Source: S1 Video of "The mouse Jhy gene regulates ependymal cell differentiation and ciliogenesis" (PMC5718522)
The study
The authors compare wild-type mice (Jhy+/+) with mice homozygous for an insertional mutation in Jhy (Jhy lacZ/lacZ), which develop juvenile hydrocephalus. They examine the ependymal cells, the ciliated cells lining the brain ventricles, and their cilia during the first postnatal weeks.

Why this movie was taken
It is the wild-type recording of a flow assay. A 500 µm vibratome section of lateral ventricle wall from a postnatal day 10 Jhy+/+ mouse was kept in medium at room temperature, and 0.5 µm yellow-green fluorescent microbeads were applied at one end. Imaging was by multiphoton microscopy at 300 frames per second; beads were tracked in Imaris. Single panel. Red spots represent beads; lines are bead tracks, with a colour bar labelled Time. The small white specks are not explained, and the cilia are not labelled. Scale bar 15 µm. The playback speed and real duration are not stated.

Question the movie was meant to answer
How do beads move over the wild-type ventricular wall, in terms of speed, direction and consistency between beads?

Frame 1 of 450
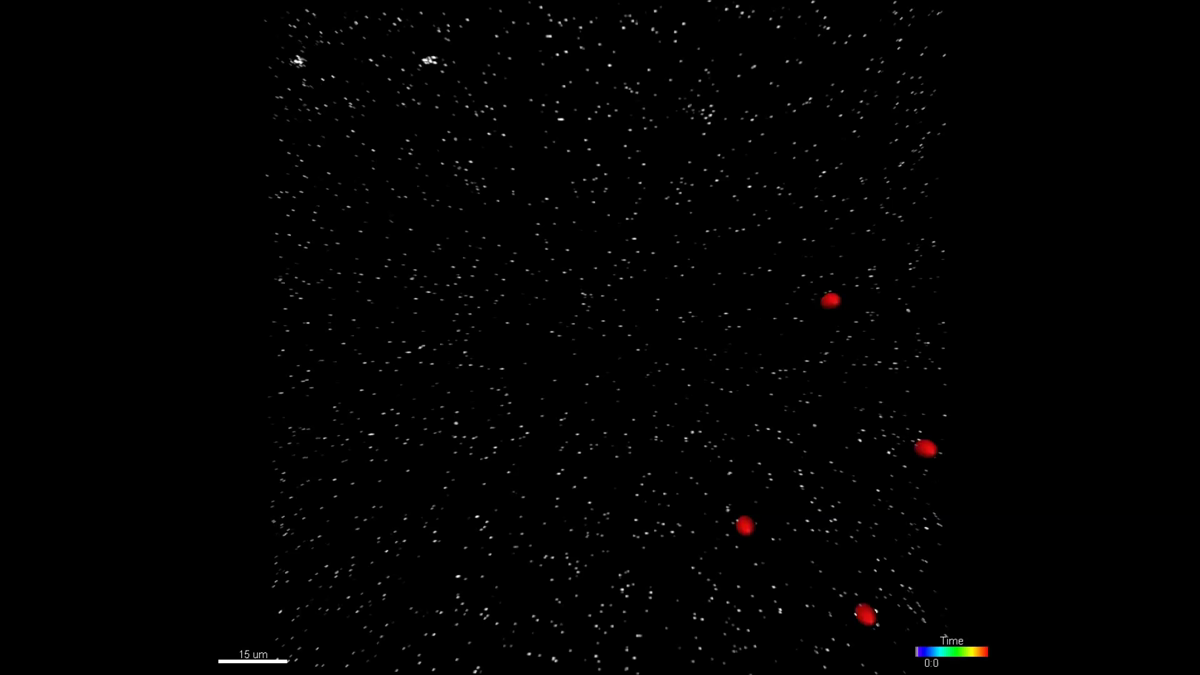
The system is the ependyma of the lateral ventricle, a single layer of epithelial cells that each carry, when mature, a tuft of motile cilia projecting into the cerebrospinal fluid. From other work, axonemal dynein slides the microtubule doublets past one another to bend each cilium, and planar cell polarity aligns the basal feet so that power strokes point the same way within a cell and between neighbours. Viscous coupling then turns many beats into a directional current close to the wall. In mice these tufts form mainly over the first postnatal week or so, so a P10 wall should be largely ciliated, with alignment still being refined.

The cilia are unlabelled here, so beads stand in for them: a working carpet should give fast, straight, parallel paths, whereas diffusion or uncoordinated beating would give jitter or swirls. Room temperature probably slows the beat.

At the start, four tracked beads lie scattered over one side of the field, tens of micrometres apart, so they will sample the output of several cells. Their markers are about 4 µm wide, far larger than a 0.5 µm bead. No bead has a track yet, so flow cannot be judged, and the small specks cannot be assigned to cilia or cells.

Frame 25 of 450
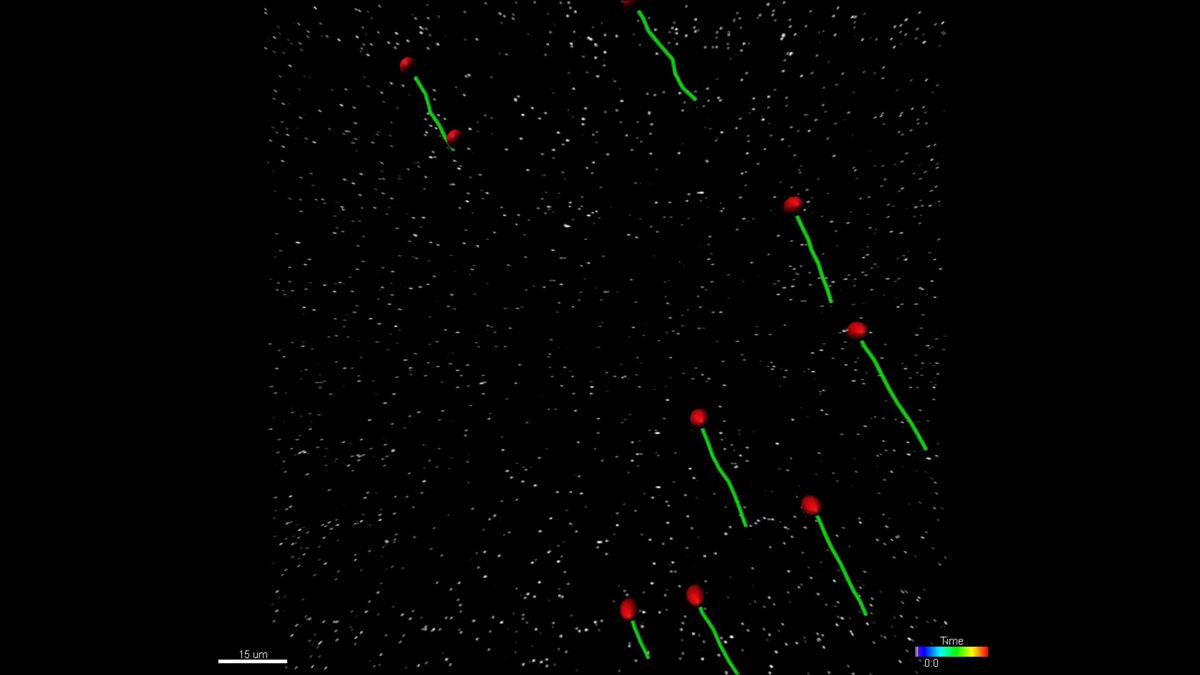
The ependymal carpet is producing a directional current: all four original beads have been carried the same way along the wall, about 22 to 30 µm each, with headings within roughly 10° of one another and no pauses or reversals. Each path probably spans two or three ependymal cells, so the near-parallel travel suggests that neighbouring cells already share a power-stroke direction at P10.

Beads newly tracked elsewhere follow the same heading, and some enter from the upstream edge. One farther downstream takes a more kinked path, perhaps crossing less well aligned tufts or lying at a different height above them. The roughly 1.3-fold spread in distance could likewise reflect height or local beating, and it argues against simple sample drift. Bulk flow from adding the beads remains possible without a control for stopped cilia.

Two bright speck clusters also moved with the beads, so they are probably untracked carried particles. Absolute speed remains unknown.

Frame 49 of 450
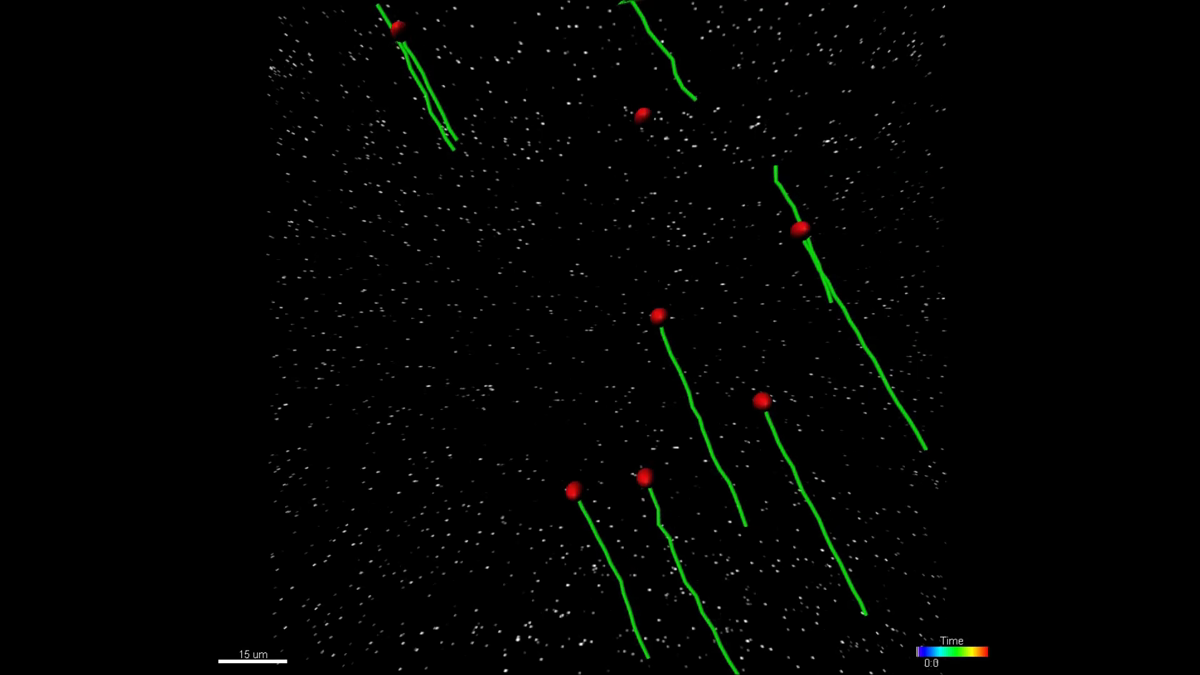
The ependymal carpet keeps the direction of its current steady over time as well as parallel across space. Six beads tracked throughout each travelled another 24 to 29 µm, with headings within about 8° and only a 1.2-fold spread in distance. In two places a later bead retraced an earlier bead's path to within about 2 µm, so those patches of wall pushed fluid the same way at two different moments. That fits stably oriented tufts, although a steady background stream would also give it. The surviving original beads already cover about 6 to 15% less than before. One original bead slowed and vanished mid-field, probably leaving the focal plane, while others left downstream.

Small sideways kinks recur without breaking the heading. They may be local beats or differently angled tufts, or just tracking error.

All beads advance in synchronised steps because each time point is held for three movie frames, so this is not pulsatile pumping. Each step is 3 to 3.6 µm. At 300 per second that would be about 1 mm/s, surprisingly fast for this tissue; the companion mutant recording shows a clock that advances about 33 ms per held step, which would give about 0.1 mm/s here. Rat ependymal explants drove about 22 µm/s at 10 µm above nearby cells [PMC10442439]. This recording's clock is cut off, so the lower figure is likelier but unconfirmed.

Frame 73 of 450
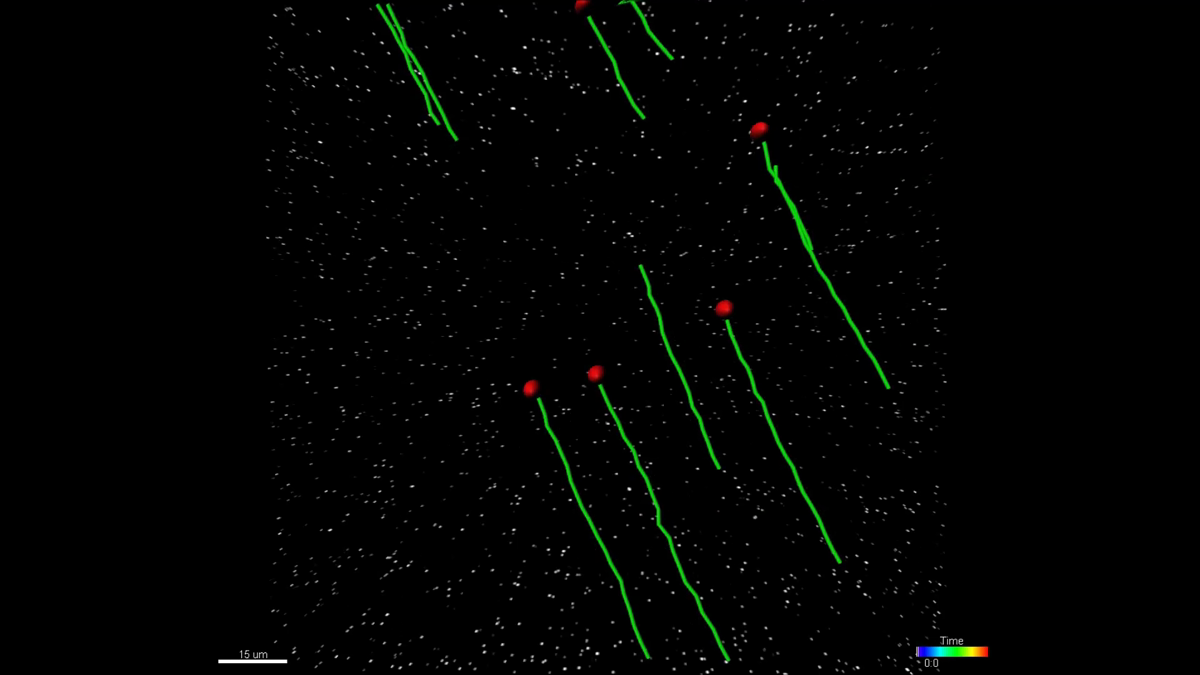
The ependymal carpet continues to drive the same directional current, but the beads reporting it are slowing one by one. The five beads followed throughout moved another 22 to 28 µm without pausing or turning back, with headings within about 7°. The four that have been tracked longest each covered about 8 to 15% less than in the previous interval, whereas the newest bead, first detected farther along the flow, went fastest. A general weakening of the pumping should have slowed the newcomer too, so the older beads have more probably changed height in a flow whose speed varies with distance from the cilia. The newcomer's wall could instead pump harder.

One bead lagged, covering about 12 µm while the others made roughly 14 to 17, then vanished mid-field. Its slowing and loss fit the same explanation, a drift out of the focal plane into slower fluid. Another bead has now passed within about 2 µm of the point where an earlier one disappeared and kept moving, so the loss there did not mark a dead patch of wall. Trails shorten at their older ends only because past positions are erased. Flow from ependymal beating still cannot be separated from background flow.

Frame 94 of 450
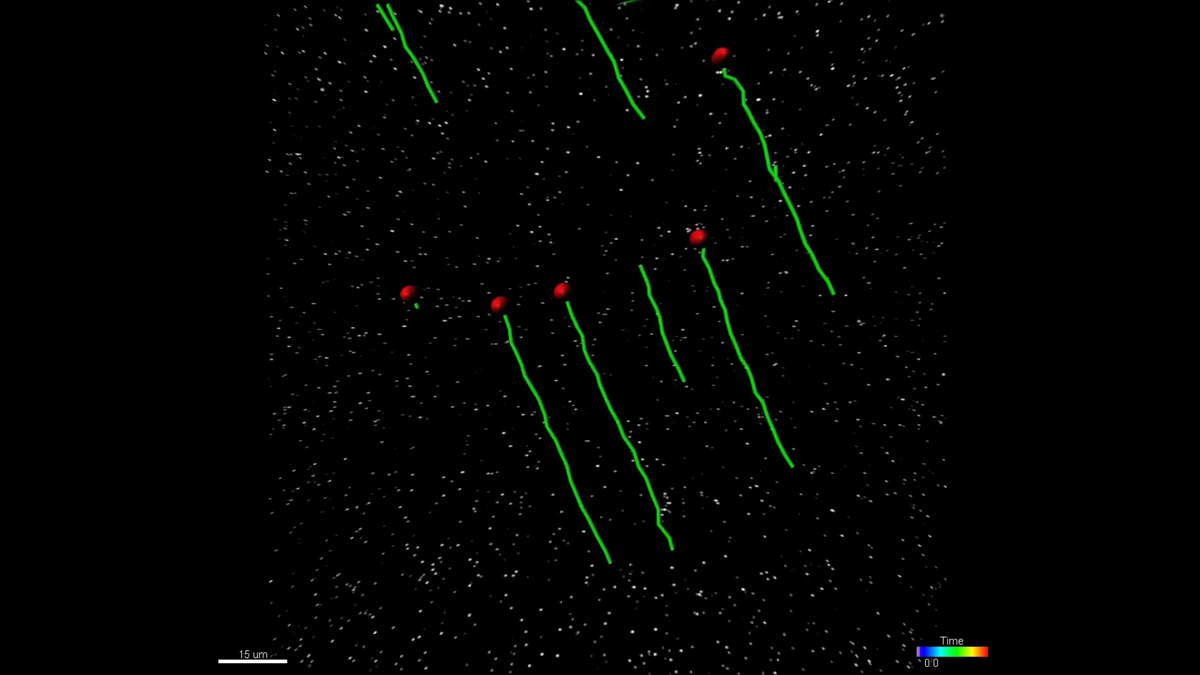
The ependyma is still driving one coherent current, but the fluid carrying the long-tracked beads keeps slowing. All four cover less per time step than before, by about 7 to 13%, without turning aside. The two neighbouring beads farthest upstream each moved about 20 µm, and their separation of roughly 14 µm changed by less than 1 µm, so fluid over one to two cell widths probably moves at one speed and slows together. A third bead covered only about 17 µm on the same heading. Gradually changing bead height, weaker pumping farther along the wall or weakening pumping everywhere could all explain the shared slowing; the lag of the third bead again argues against drift of the whole sample.

The bead farthest downstream jogged sideways by a few micrometres over its last steps, then resumed its course. A brief push from a differently angled tuft, a change of height or a tracking error could explain this; one bead cannot show a lasting defect in alignment. A newly tracked bead appeared mid-field and took its first 3 µm step along the common heading, faster than the average pace of the older beads, and extends the flow to another patch of wall.

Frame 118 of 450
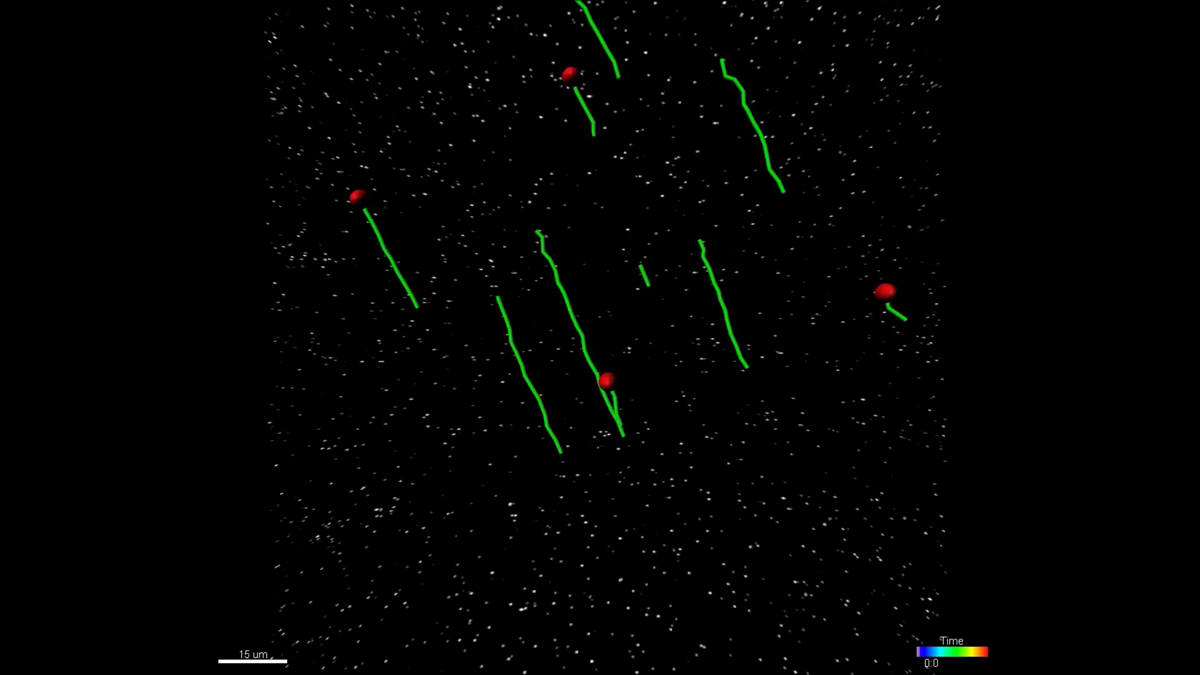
The ependyma keeps its current going while the beads reporting it turn over, and the replacements move faster than the beads they replace. Four of the five beads followed before vanish mid-field, after slowing to roughly 2.4 to 2.8 µm per time step. The survivor moves another 24 µm on the common heading, and three new beads make about 3.4 to 3.8 µm per step, so the losses do not reflect a general stalling of cilia. Beads slipping out of the focal plane into slower fluid fit both the slowing and the disappearance.

One lost bead lagged, covering about 15 µm while the survivor covered 19, and its last step was short.

One new bead follows a path used about 45 movie frames earlier to within roughly 2 µm, at a faster pace than the earlier bead had when last seen, so that patch of wall still sees the same flow direction while speed differs between beads on almost the same line. Another, over wall not sampled before, first moves about 4.5 µm obliquely and then turns along the flow. Differently angled tufts could deflect it, but so could a tracking error in its unusually elongated marker. Background flow is still not excluded.

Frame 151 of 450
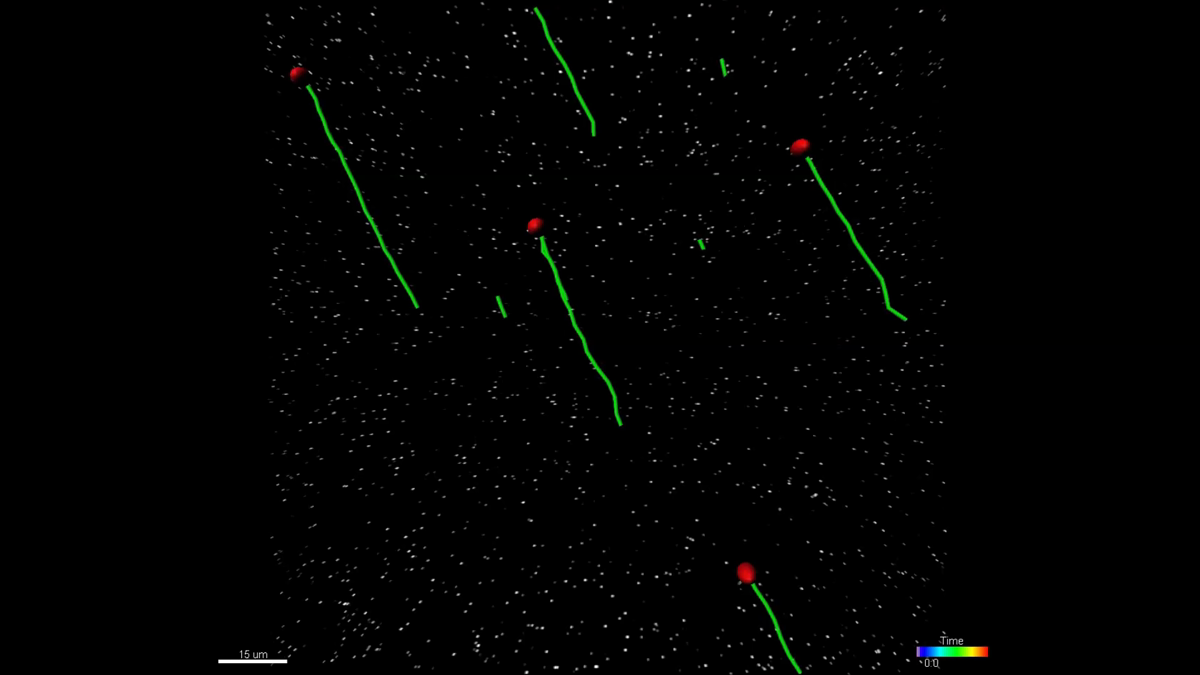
The ependyma's current persists, with one direction but different speeds for different beads. Three beads followed throughout keep headings within about 6° without pausing. Two travel roughly 37 µm, while the one nearest the side edge covers only about 30 µm. That laggard is also the bead tracked longest, and it has itself slowed by nearly a tenth. A bead entering from the upstream edge is fastest, covering about 16 µm while the others make 10 to 13. Tuft density, beat rate or bead height could produce such differences, but the recurring contrast between fresh and long-tracked beads favours height.

The bead that began obliquely now runs almost straight for about 37 µm, angled only slightly more than the others, so its first step gives no evidence of persistently misaligned tufts. Another bead closely retraces an earlier path and reaches the spot where that bead vanished, still moving, so the cilia there had probably not stalled. Two diffuse, untracked speck clusters, one near a side edge and one beside the entering bead, each move about 10 to 12 µm in the same direction, at a slower pace than that bead. They are probably out-of-focus beads, and their slowness fits lower speeds away from the focal layer. Steady background flow could still produce the common direction.

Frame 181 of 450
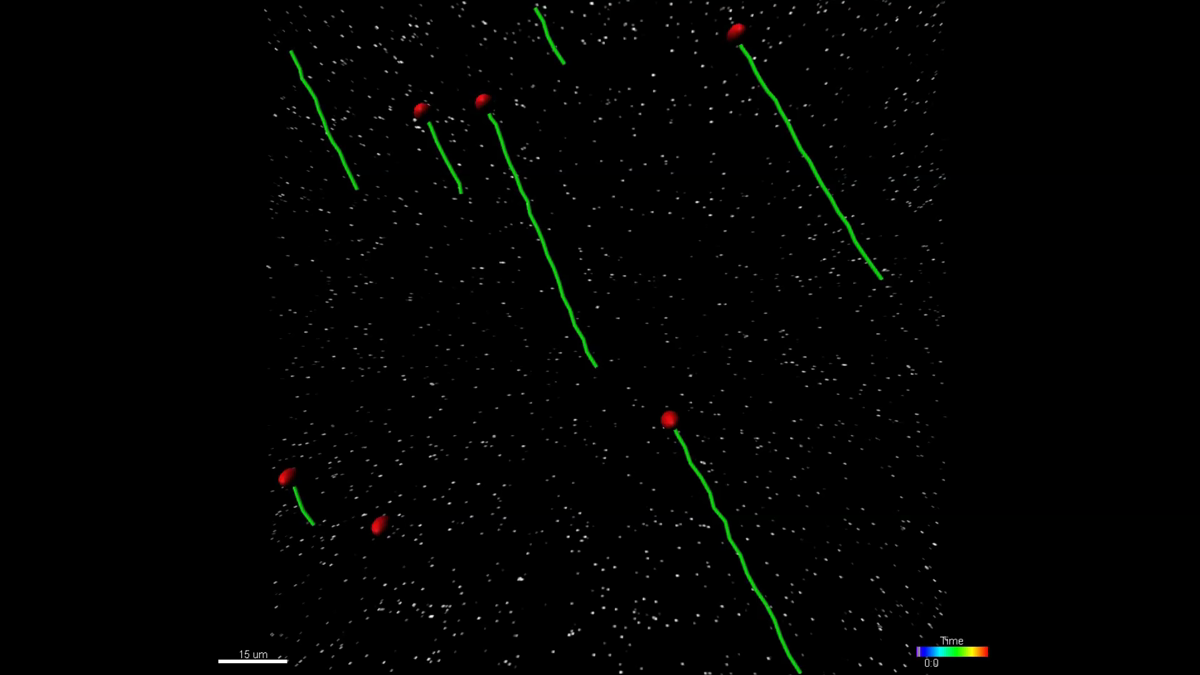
The ependymal current keeps its direction but differs in speed, now clearly between neighbours. A bead that appears mid-field only about 12 to 13 µm beside an established one covers roughly 17 µm while its neighbour makes about 14, so local speed is not always uniform over a cell width or so, as the earlier neighbouring pair suggested. Different heights above the cilia probably explain this best, although unequal beating by adjacent cells is possible.

The bead that entered from upstream stays fastest, travelling about 38 µm against 29 to 30 µm for the two others followed throughout. It is nevertheless slowing, from about 4 to 3.5 µm per time step over many cell widths, and the two others have slowed by more than a tenth since the last interval. The gradual loss of speed fits beads changing depth in the flow better than a brief push from one tuft. All three headings agree within about 7°.

A further bead, near the side edge, soon takes up the same heading; another has only just appeared. The longest-tracked bead slowed to about two-thirds of its early pace and then vanished roughly 10 µm short of the field's edge, so it too probably left focus in slower fluid; fresh beads elsewhere show that the cilia had not stalled generally.

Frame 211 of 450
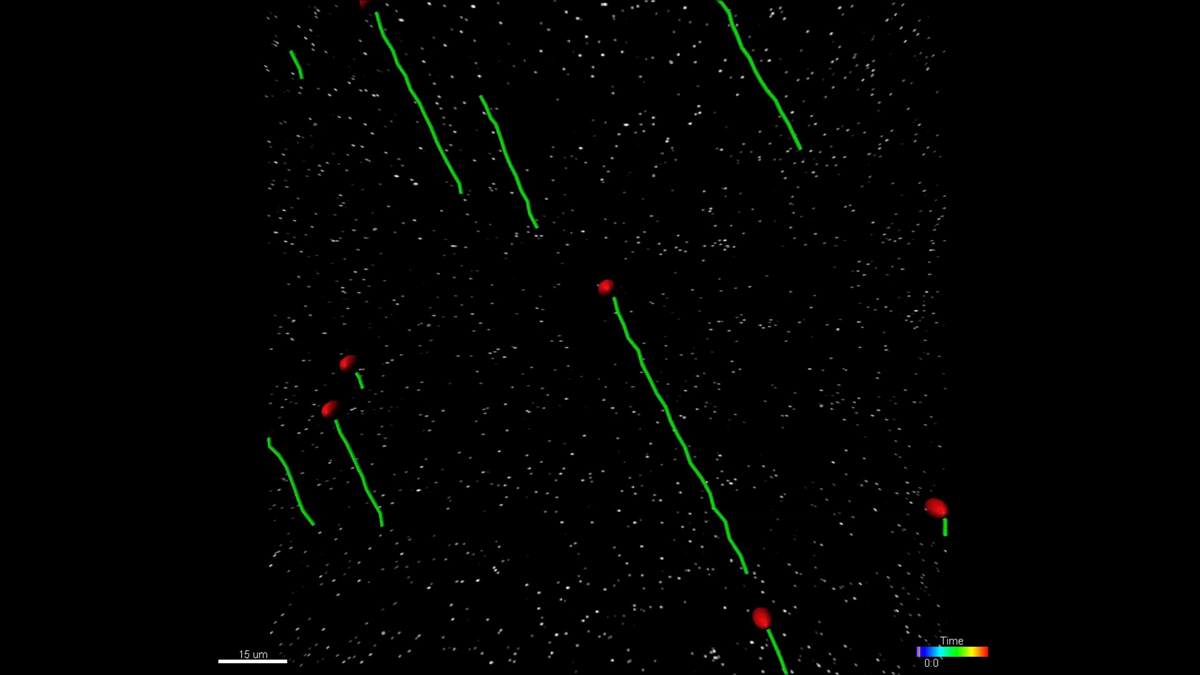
The ependymal current keeps its direction over fresh stretches of wall, while the formerly fast bead loses most of its lead. Three beads followed throughout keep headings within about 5° and never pause. The fast bead covers roughly 32 µm against about 27 to 28 µm for the other two, down from 38 in the same number of time steps before. The bead that had appeared beside an established neighbour also slows, by nearly a fifth. This steady decline suggests beads moving gradually into slower fluid, either by changing height or by crossing cells that pump less strongly.

A bead entering from the upstream edge runs parallel to the fast bead's earlier path, within about 3 µm, and already moves slightly faster than that bead does now. Fluid along that lane therefore still moves quickly, so the older bead's slowing does not mean that the whole carpet is weakening.

Several tracks begin with a small hook before taking up the common heading, which points to uncertain first detections more than to misaligned tufts. Two beads leave at or near the field edges; another vanishes mid-field after slowing, probably out of focus. Background flow remains possible.

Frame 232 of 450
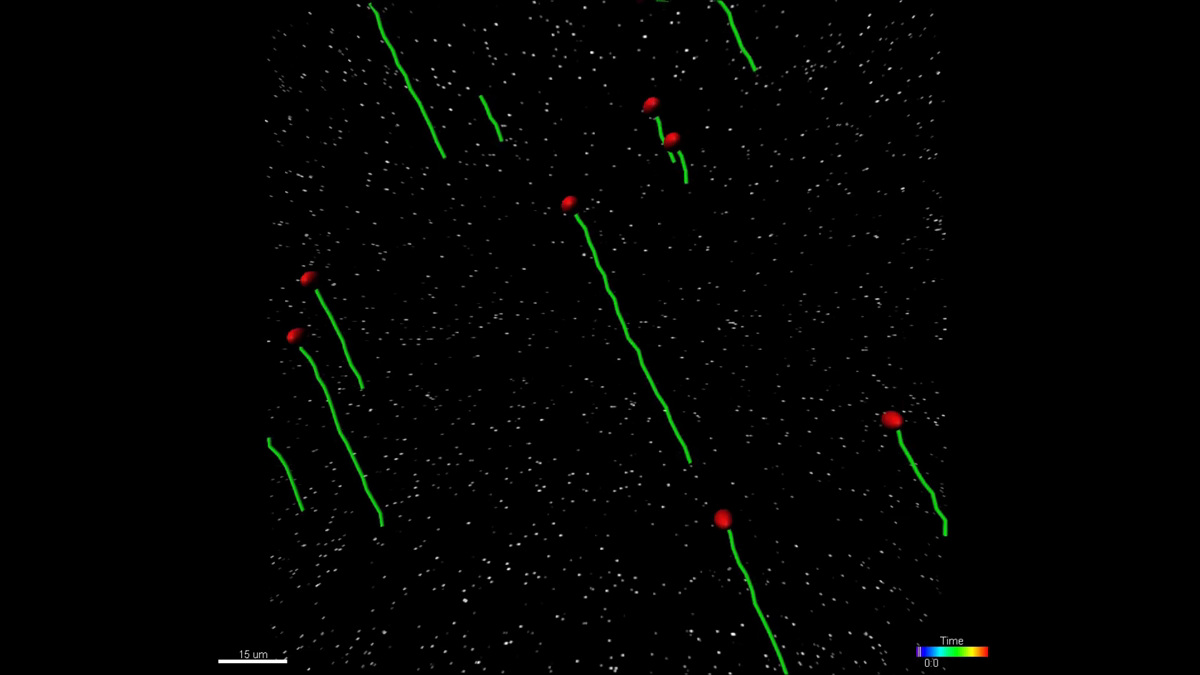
The ependyma is still driving one directional current, and the speed differences between beads now look tied to how long each has been in view more than to the wall beneath it. Five beads followed throughout keep headings within about 6° and never reverse, covering roughly 18 to 23 µm.

The bead that was fastest has lost its lead at about 20 µm, while the one following within 1 to 2 µm of its earlier path is now fastest, at about 23 µm. Near the opposite side edge the same pattern appears: in a neighbouring pair, the more recently detected bead gains about 2 µm on the older one, a speed difference across a cell width. Two beads newly detected far downstream, 8 to 9 µm apart, also begin fast, at over 3 µm per time step, although they are nowhere near the upstream lane. A strong patch of tufts could explain the lane alone. It would not explain fast newcomers in three separate places, so beads probably come into focus in faster fluid and drift into slower layers.

The tandem beads travel on nearly the common heading and extend the flow to that patch. Background flow is still not excluded.

